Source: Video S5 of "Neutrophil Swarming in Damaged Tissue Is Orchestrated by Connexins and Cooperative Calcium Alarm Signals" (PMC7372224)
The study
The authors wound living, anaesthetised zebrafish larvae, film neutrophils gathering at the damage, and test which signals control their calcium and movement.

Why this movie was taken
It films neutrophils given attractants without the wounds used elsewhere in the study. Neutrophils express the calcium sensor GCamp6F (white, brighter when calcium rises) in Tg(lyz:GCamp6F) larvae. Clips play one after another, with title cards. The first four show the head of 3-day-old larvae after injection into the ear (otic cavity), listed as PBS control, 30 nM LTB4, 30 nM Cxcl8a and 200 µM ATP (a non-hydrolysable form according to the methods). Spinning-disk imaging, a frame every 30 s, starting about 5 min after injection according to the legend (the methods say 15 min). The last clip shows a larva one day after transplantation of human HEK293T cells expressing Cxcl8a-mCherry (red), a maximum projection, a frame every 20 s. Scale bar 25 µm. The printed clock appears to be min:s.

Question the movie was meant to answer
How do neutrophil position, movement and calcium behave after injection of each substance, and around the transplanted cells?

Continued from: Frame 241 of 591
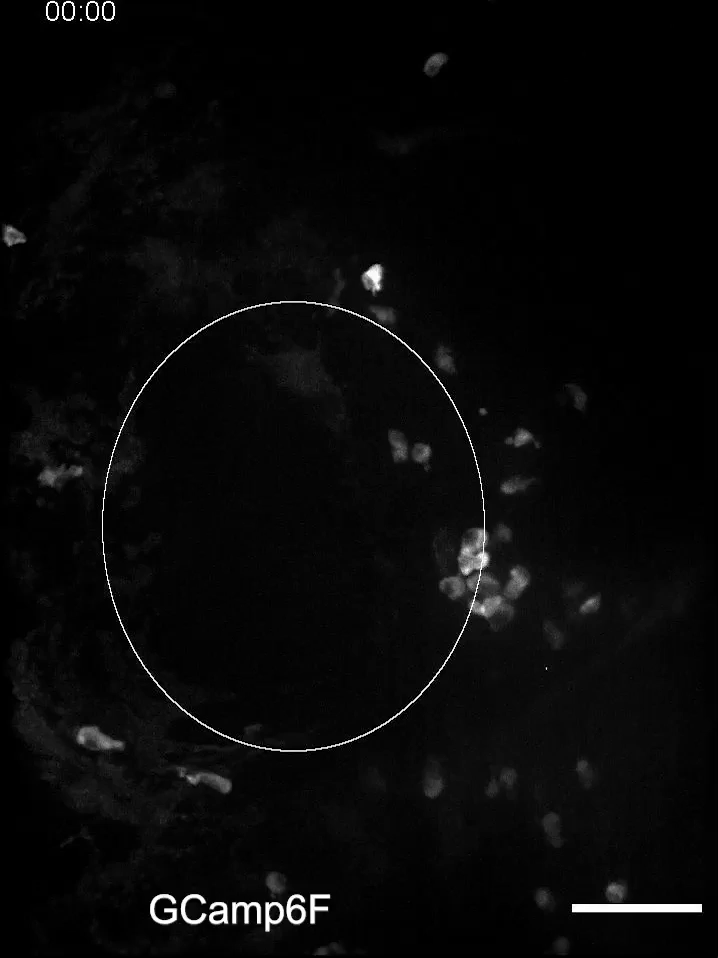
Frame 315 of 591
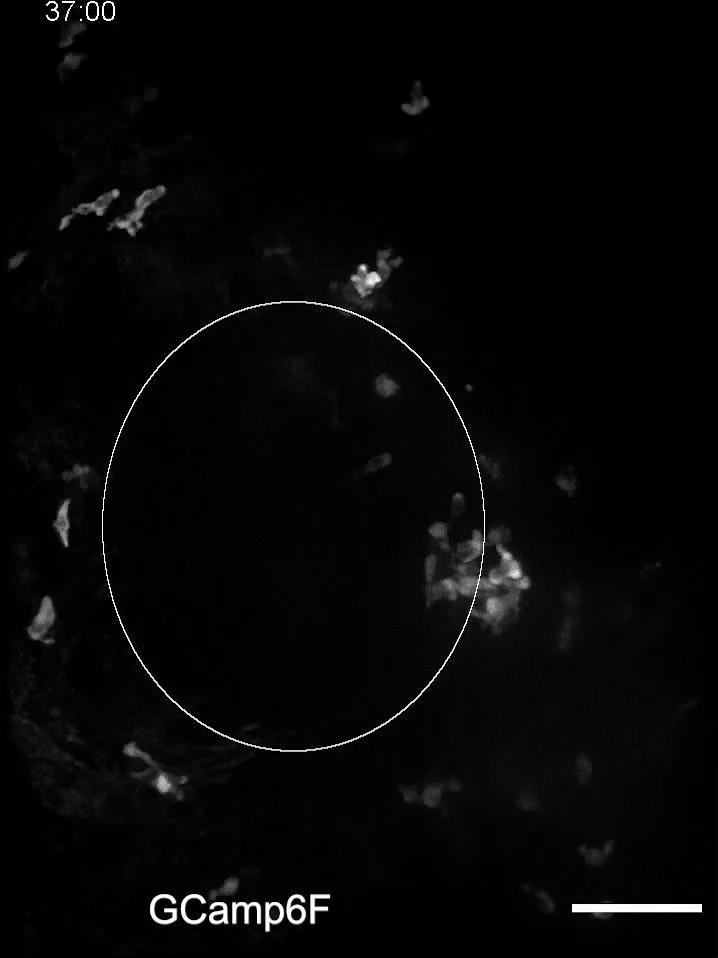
Cxcl8a keeps neutrophils gathered at one side of the ear for 37 minutes, but recruits only slowly beyond the early cluster. Most of its cells barely move and stay rounded, unlike the restless LTB4 patch. The group grows from about seven or eight cells to perhaps a dozen, partly as neighbours along the adjacent wall join it by about 24:30, and its inner edge loosens into the outline. This fits an attractant held on matrix or leaking at the needle site, with adhesion or relayed LTB4 helping retention. A smaller group forms beyond the upper margin, while cells on the opposite side elongate and crawl without entering.

Entry remains limited. A curved cell lies just inside the upper wall at 18:30, and two dim cells lie deeper at 37:00, but the initial inner pair never advanced to the centre. They may be on the roof or floor.

GCamp6F stays patchy and steady. The brightest neutrophil of the cluster crawls from its inner to its outer side between about 15:30 and 18:30 and carries its signal with it, so the bright spot moved with the cell rather than passing to others; high sensor level or sustained calcium fits better than a travelling transient. Neighbours stay dim, and none of the abrupt flares seen with LTB4 appears in the cluster. Retention here therefore proceeds without them. The bright cell beyond the upper margin also keeps its signal while changing shape, at least to 18:30.

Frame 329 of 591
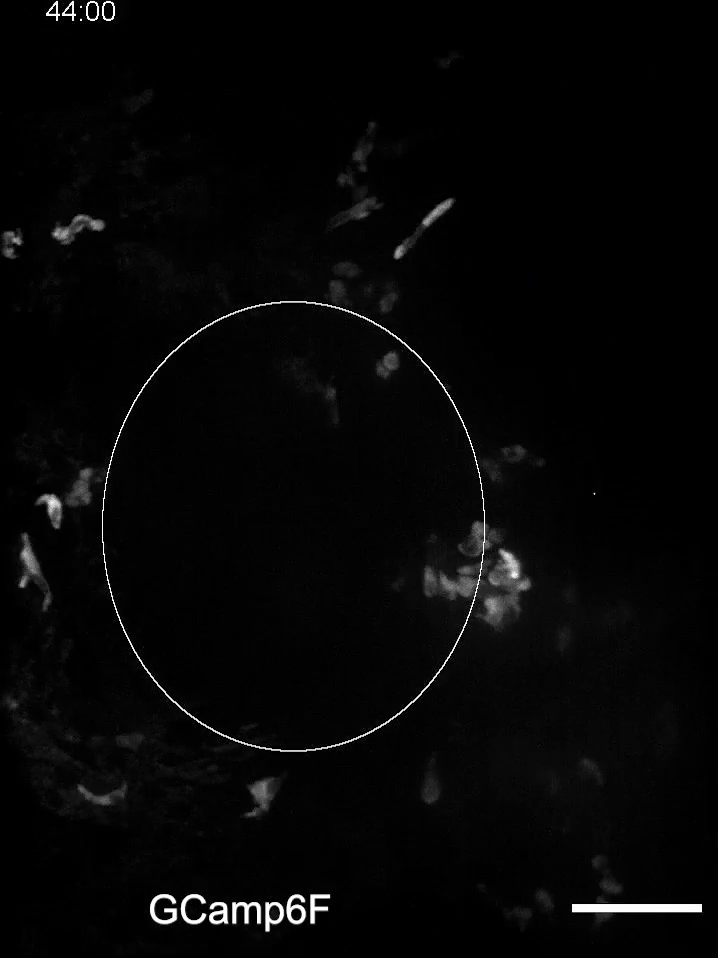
Cxcl8a still holds a neutrophil cluster at the side wall, but individual cells around it are free to leave. The outer core stays compact while its inner fringe thins by a few cells. From 40:30, a cell on the cluster's side crawls about 30-35 µm in 3.5 minutes along the lower rim, crossing outward over the outline without an obvious pause. Such speed fits normal neutrophil motility, and the smooth crossing suggests that it moved over the sac's outer surface. That weakens overlap with the outline as evidence of entry. Two dim cells remain near the upper wall without advancing to the centre, so deep recruitment stays weak.

Beyond the upper wall, the brightest compact cell probably stretches into a thin rod and moves away, leaving dimmer rounded cells. Its GCamp6F signal falls as it elongates, so cell thickness or falling calcium now seems as plausible as the high sensor level suggested earlier. The cluster shows no shared flash.

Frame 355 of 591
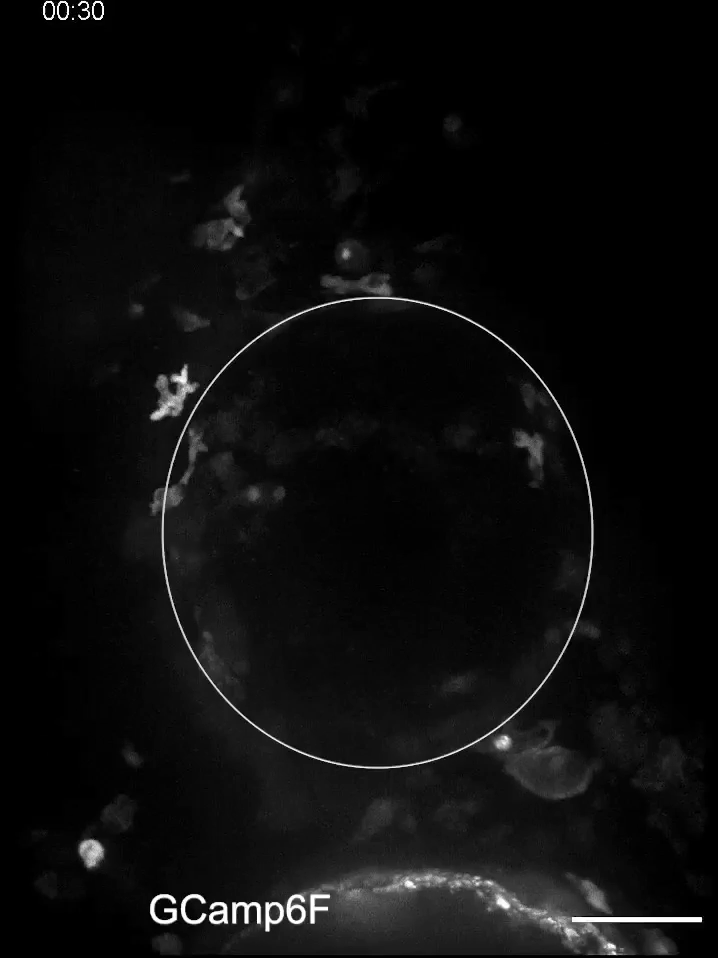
With ATP in the ear of what should be a new larva, neutrophils are spread around the otic cavity in ones and twos, without the one-sided crowd that Cxcl8a already showed at its start. A flattened cell lies along the upper rim, two joined by a thin strand straddle one side wall, and another sits just inside the opposite wall, perhaps on the roof or floor. ATP has therefore caused no obvious early clustering.

GCamp6F is dim in most of them, so ATP has not left a shared, sustained calcium rise, although P2X receptors can open and desensitise within seconds, well before filming. The brightest cell, outside the side wall, has several branched arms, so a thick rounded body does not easily explain its signal; raised calcium or more sensor is possible. Some small round cells are bright too, perhaps contracted or damaged. A pale body about 18 µm wide beside the lower rim looks too large for a typical neutrophil, and the granular bright band below is probably autofluorescent tissue.

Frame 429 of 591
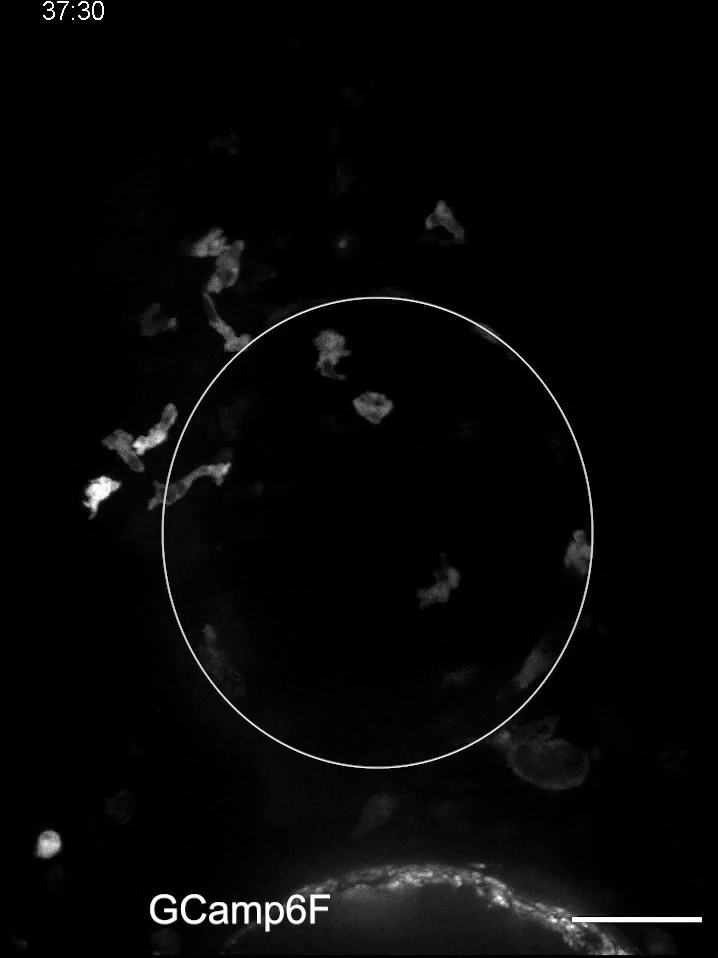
Under ATP, neutrophils become more numerous over the ear but stay dispersed, so any recruitment is late and does not build a cluster. A cell probably from the opposite wall has moved inside the outline by 6:30, yet only one to three clear cells lie well inside until 25:00. By 31:30 four or five do, and at 37:30 three remain well inside with others along the margins. They elongate, round up and change places as single cells, which looks more like exploratory crawling than convergence on a source. Late arrivals could reflect weak attraction, secondary signals or chance patrol.

The brightest neutrophil crosses the outline inward by 6:30, lingers beside the wall, then moves back out by about 28-31 minutes, so many of these cells may be crawling over the sac's surface. It remains brightest through many shapes, favouring high sensor level or sustained calcium over thickness, yet its signal also flickers and peaks near 11:00, so calcium changes may ride on that level. At 30:00, part of a neutrophil just beyond it flares and is dim again half a minute later, a likely single-cell calcium transient. It does not pass to the cells around it, and GCamp6F stays modest in most others.

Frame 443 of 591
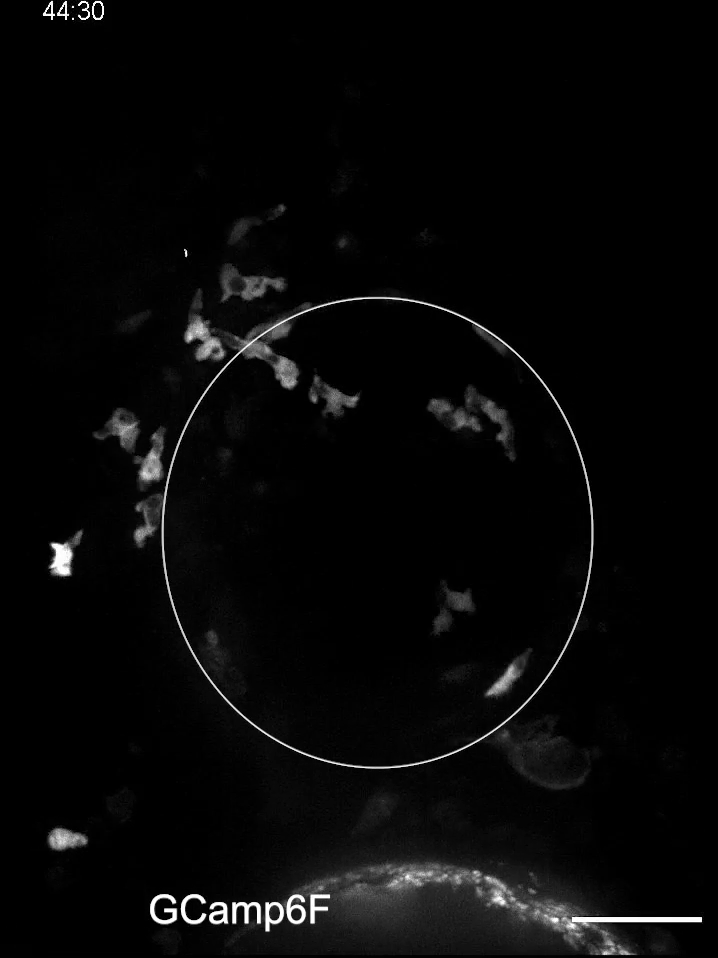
Late in the ATP clip, individual neutrophils probe or cross the wall of the ear and keep exploring. At the upper side wall, a cell pushes a broad front about 10 µm inward over seven minutes while its thin tail stays at the margin, with another neutrophil joining it there by 43:30. This slow, anchored passage fits squeezing through the sac epithelium better than gliding over it, although projection cannot prove it.

About five or six cells lie within the outline by 44:30. Two approach from different sides, one travelling roughly 25-30 µm, and meet, while the stretched cell at the side margin retreats outward. This two-way traffic, and the loose string outside that wall, argue against strong convergence.

The brightest neutrophil drifts away still bright and brightens further at 44:00-44:30. Near the lower margin another neutrophil brightens at 39:30 while compact, dims from about 41:00, and brightens again by 44:00 when elongated. Two rises in different shapes make thickness alone unlikely and suggest repeated calcium transients in one cell, though focus may contribute; its neighbours do not follow. A distant round cell now extends a protrusion, making my earlier suggestion of damage unlikely for that cell.

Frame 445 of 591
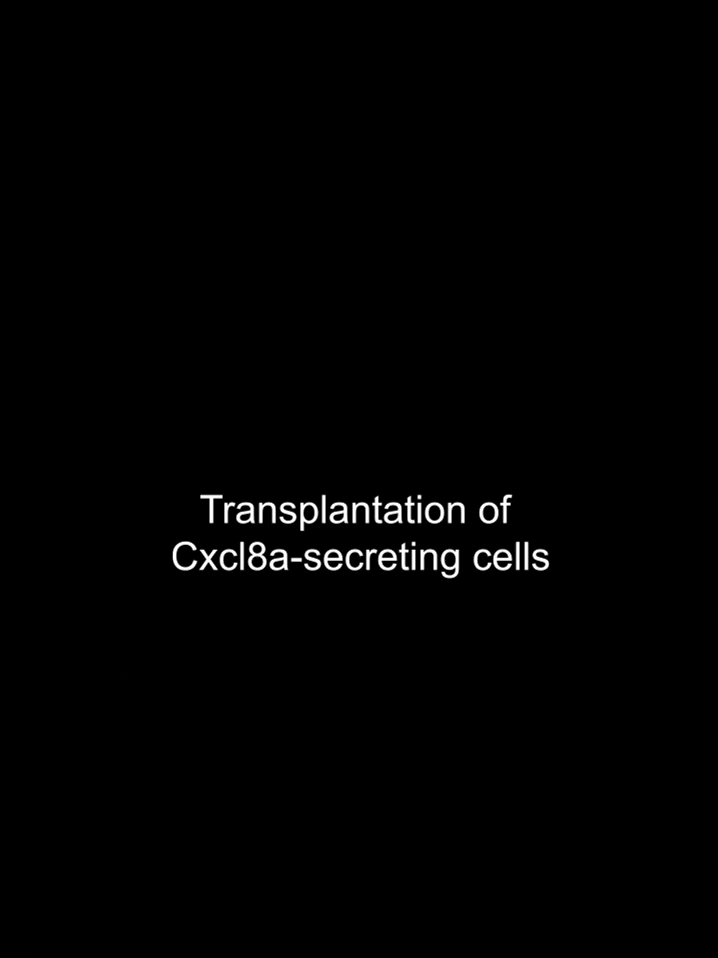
The ATP clip ends with neutrophils still dispersed over and around the ear, so in this larva ATP produced neither the one-sided crowd seen with LTB4 and Cxcl8a nor a calcium rise shared across cells, only brief rises in single neutrophils. Across the injections, clustering and calcium do not go together simply: the LTB4 cluster flared repeatedly, the Cxcl8a cluster stayed steady, and scattered ATP cells flickered one at a time. Each condition is one larva, and early transients were unfilmed.

The next card announces transplanted Cxcl8a-secreting cells; no cells are visible yet. These HEK293T cells have probably released chemokine for a day, so neutrophils should meet a replenished gradient rather than a fading bolus. Receptor internalisation could by then have dulled their response, while dying human cells could add damage signals of their own. Neutrophils gathering at mCherry-marked cells with modest GCamp6F would support attraction without sustained calcium; rises confined to contacting cells would suggest a local cue. Contact in a maximum projection may only be overlap in depth.

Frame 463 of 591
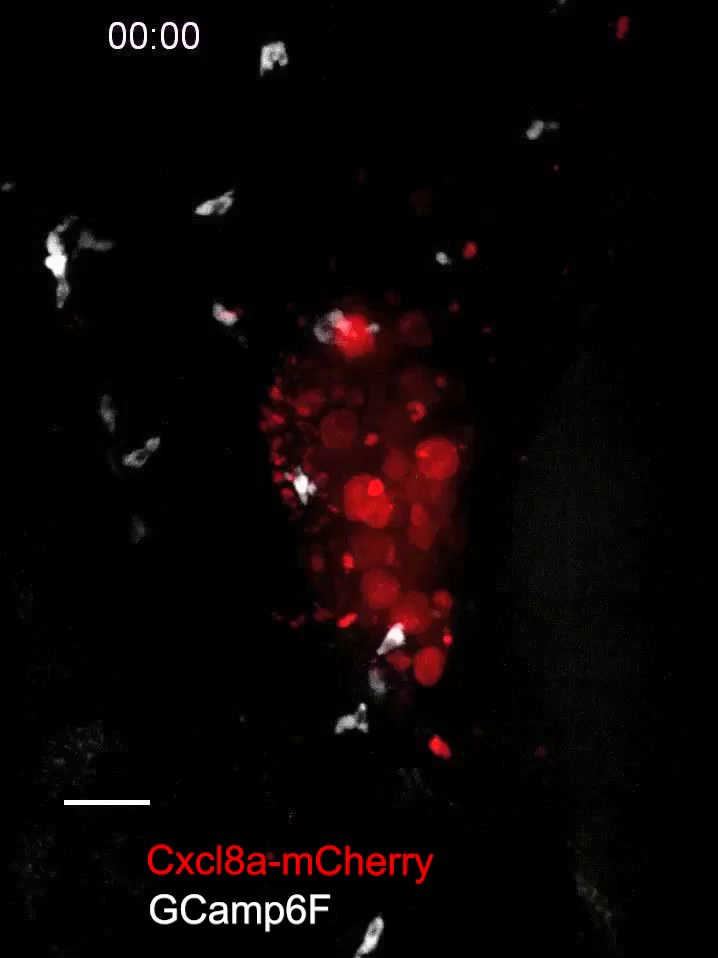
One day after transplantation, the HEK293T cells form a compact graft about 60 by 110 µm, and neutrophils sit at it as single cells rather than a swarm. About four touch or overlap the graft's edges and another lies just beyond one end, while most of the rest are scattered through the surrounding tissue, mainly on one side. A lasting Cxcl8a source may therefore hold a few cells or draw brief visits; movement must show which.

Many human cells look round and intact, but small mCherry-bright bodies crowd one flank and dot the tissue nearby. These could be apoptotic fragments or material taken up by host phagocytes, so damage cues may accompany the chemokine. One neutrophil near the graft overlaps mCherry, possibly ingested debris.

GCamp6F is bright in the neutrophil among the fragments and in one at the opposite end of the flank, yet dim in the cell overlapping a strongly mCherry-positive human cell. An equally bright neutrophil lies some 60 µm away, so high signal does not simply follow contact.

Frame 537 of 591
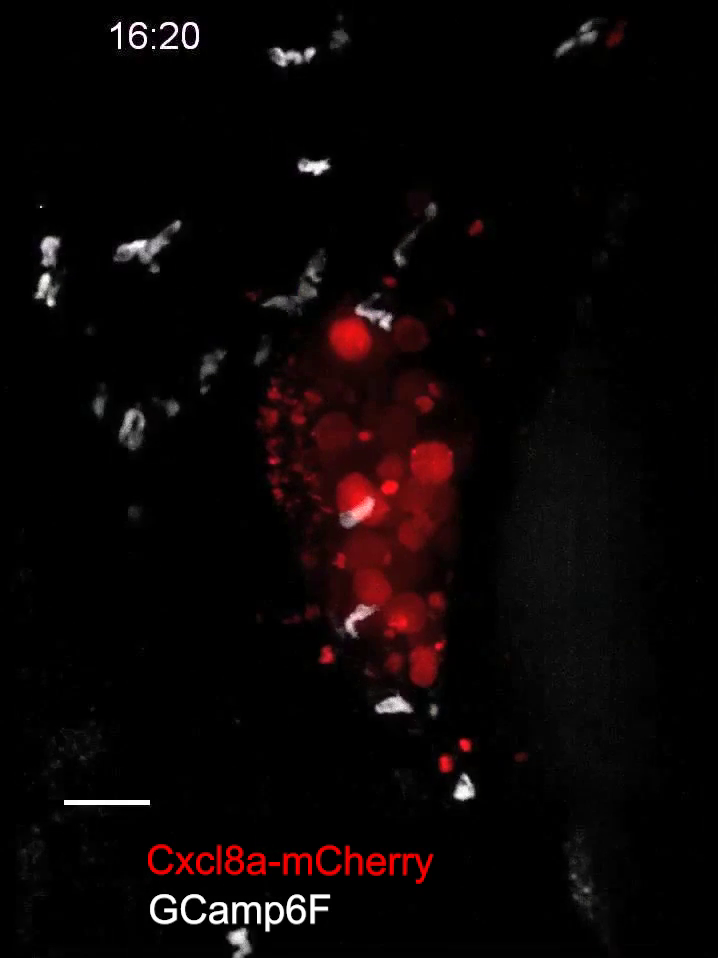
The transplant is drawing repeated visits from neutrophils, but it still builds no swarm. At its upper end, the cell over the strongly mCherry-positive human cell apparently leaves along the near flank by 8:00, while another crosses the graft face and probably turns back to that end. By 13:40 three or four neutrophils gather loosely there, and by 16:20 they are spreading apart again. Sustained Cxcl8a, perhaps with dying-cell signals, could hold them near the graft without keeping them in place; receptor internalisation may help them leave.

The neutrophil among the fragments lingers for over ten minutes, then probably moves about 15-20 µm to overlap human cells, so exploring or debris handling can pause its travel. The mCherry body I thought might be ingested is left behind by 10:40-13:40, making passing contact likelier.

GCamp6F remains modest in most visitors. The lingering cell is brighter while compact and lobed, but some distant neutrophils are at least as bright, and no rise spreads among those that meet.

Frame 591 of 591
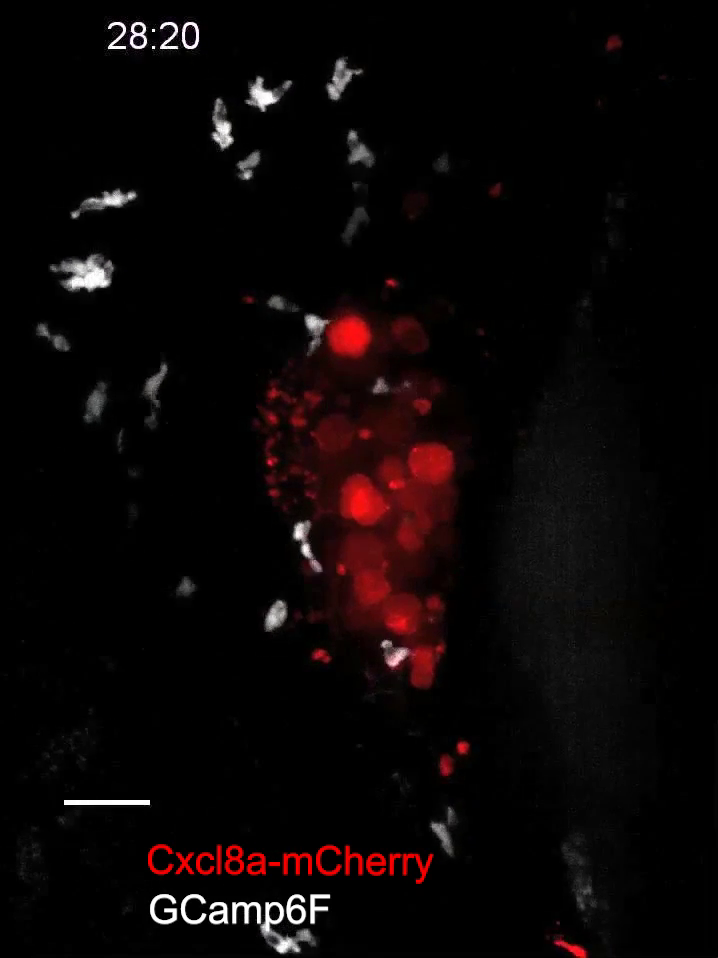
The transplanted cells hold some neutrophils and release others, so by the end there is still no swarm. At the upper end, one neutrophil creeps round the strongly mCherry-positive human cell, shifting some 15-20 µm in twelve minutes yet apparently staying against it. Another climbs from just below the graft onto its lower end. The visitor on the graft face withdraws toward the flank by about 18:20, then fades among the human cells by about 22:40, probably going deeper. A second neutrophil crawls up the flank from about 17:00 and takes a place beside the fragments, where it stays to the end. A third, near the lower end, carries a small mCherry-positive body at one tip and moves about 25 µm outward. Beyond the lower end, a bright neutrophil sits against two detached mCherry bodies until about 25 minutes, then moves off.

Such two-way traffic beside a lasting source fits adhesion to human cells or fragments, balanced by receptor desensitisation, although depth overlap could mimic contact. The mCherry at one cell's tip could be debris being handled, or chemokine taken up: in other work, neutrophils touching such transplants accumulate Cxcl8a-mCherry, largely through Cxcr1 (PMC6856356).

About 65 µm away, neutrophils meet, part and bunch again, so even clustering does not require the graft. That bunch is among the brightest in GCamp6F, probably partly through overlap, while cells at the graft are on average little brighter than those away from it. Graft contact therefore produces no shared, sustained calcium rise at the sampled times, though short transients remain possible.

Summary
Neutrophils read attractants through surface receptors, polarise actin and crawl, while GCamp6F reports their calcium. After PBS they patrolled singly around the ear for 44:30, making brief contacts without gathering. With LTB4, they reached one side wall by about 12-14 minutes and condensed into a patch of roughly eight to ten cells from about 16:00; about five lay within the ear outline by 44:00. Single or touching cells in this patch flared abruptly, most strongly at 30:00 and 37:30, after which the core stayed bright. With Cxcl8a, seven or eight touching cells were already at one wall at 00:00, growing to perhaps a dozen by 37:00, with little deep entry and steady calcium signal. With ATP, cells stayed dispersed, about five or six lay within the outline by 44:30, and a few showed brief individual rises. Around the one-day-old Cxcl8a graft, neutrophils arrived, lingered and left over 28:20 without forming a swarm. No condition gave a calcium rise shared by all the recruited cells. Retention at the gathering sites probably involves adhesion or relayed LTB4, neither of which was measured.

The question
The movie answers this partly. Position is clearest: PBS cells stay scattered (frames 21-109), LTB4 cells gather at one side and some probably enter (129-217), Cxcl8a cells cluster early at one side (241-329), ATP cells remain dispersed (355-443), and graft visitors come and go (463-591). Movement continues in every condition, though the Cxcl8a cluster itself is nearly still. Calcium is modest and patchy in most cells. Abrupt rises are nearly absent after PBS, absent from the Cxcl8a cluster, repeated in the LTB4 core and occasional in single ATP cells. Attraction therefore does not require a high, shared calcium signal, but the LTB4 clip does not show clustering free of calcium events. At a laser wound in another movie of the study the signal in the whole cluster stays high for over half an hour, unlike any clip here. Limits are one larva per condition, unfilmed first minutes, saturated display in the LTB4 core, projection that confuses entry with overlap, and brightness that also depends on thickness, overlap, depth and sensor level. By the 25 µm bar, neutrophils at the ear look only about two-thirds as long as those at the graft, so ear distances may be underestimates.

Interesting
1. LTB4 and Cxcl8a gathered neutrophils at one side of the ear. This could mark a needle track or attractant leak that steers recruitment, or simply an easier tissue route. Confidence is high for the asymmetry and low for the cause. Co-injecting labelled dextran and changing the puncture side would test it.

2. Under LTB4, cells held in the core flared within half a minute while cells crawling inside the outline stayed dim, and the Cxcl8a cluster, though just as packed, did not flare. Crowding alone is then not enough; LTB4 signalling, a dying cell or needle damage at that spot could be the trigger. Confidence is high that the flares are real and local, low for the cause. A calcium-insensitive reference, a death marker and more larvae would separate these.

3. Neutrophils left a presumably lasting Cxcl8a source, while others bunched about 65 µm away. Receptor desensitisation could release them; patrol or depth overlap could mimic visits. Confidence is moderate for two-way traffic and low for the mechanism. Control HEK293T grafts, plus tagged or internalisation-defective Cxcr1, would test it; an apoptosis marker would show whether the mCherry fragments contribute.

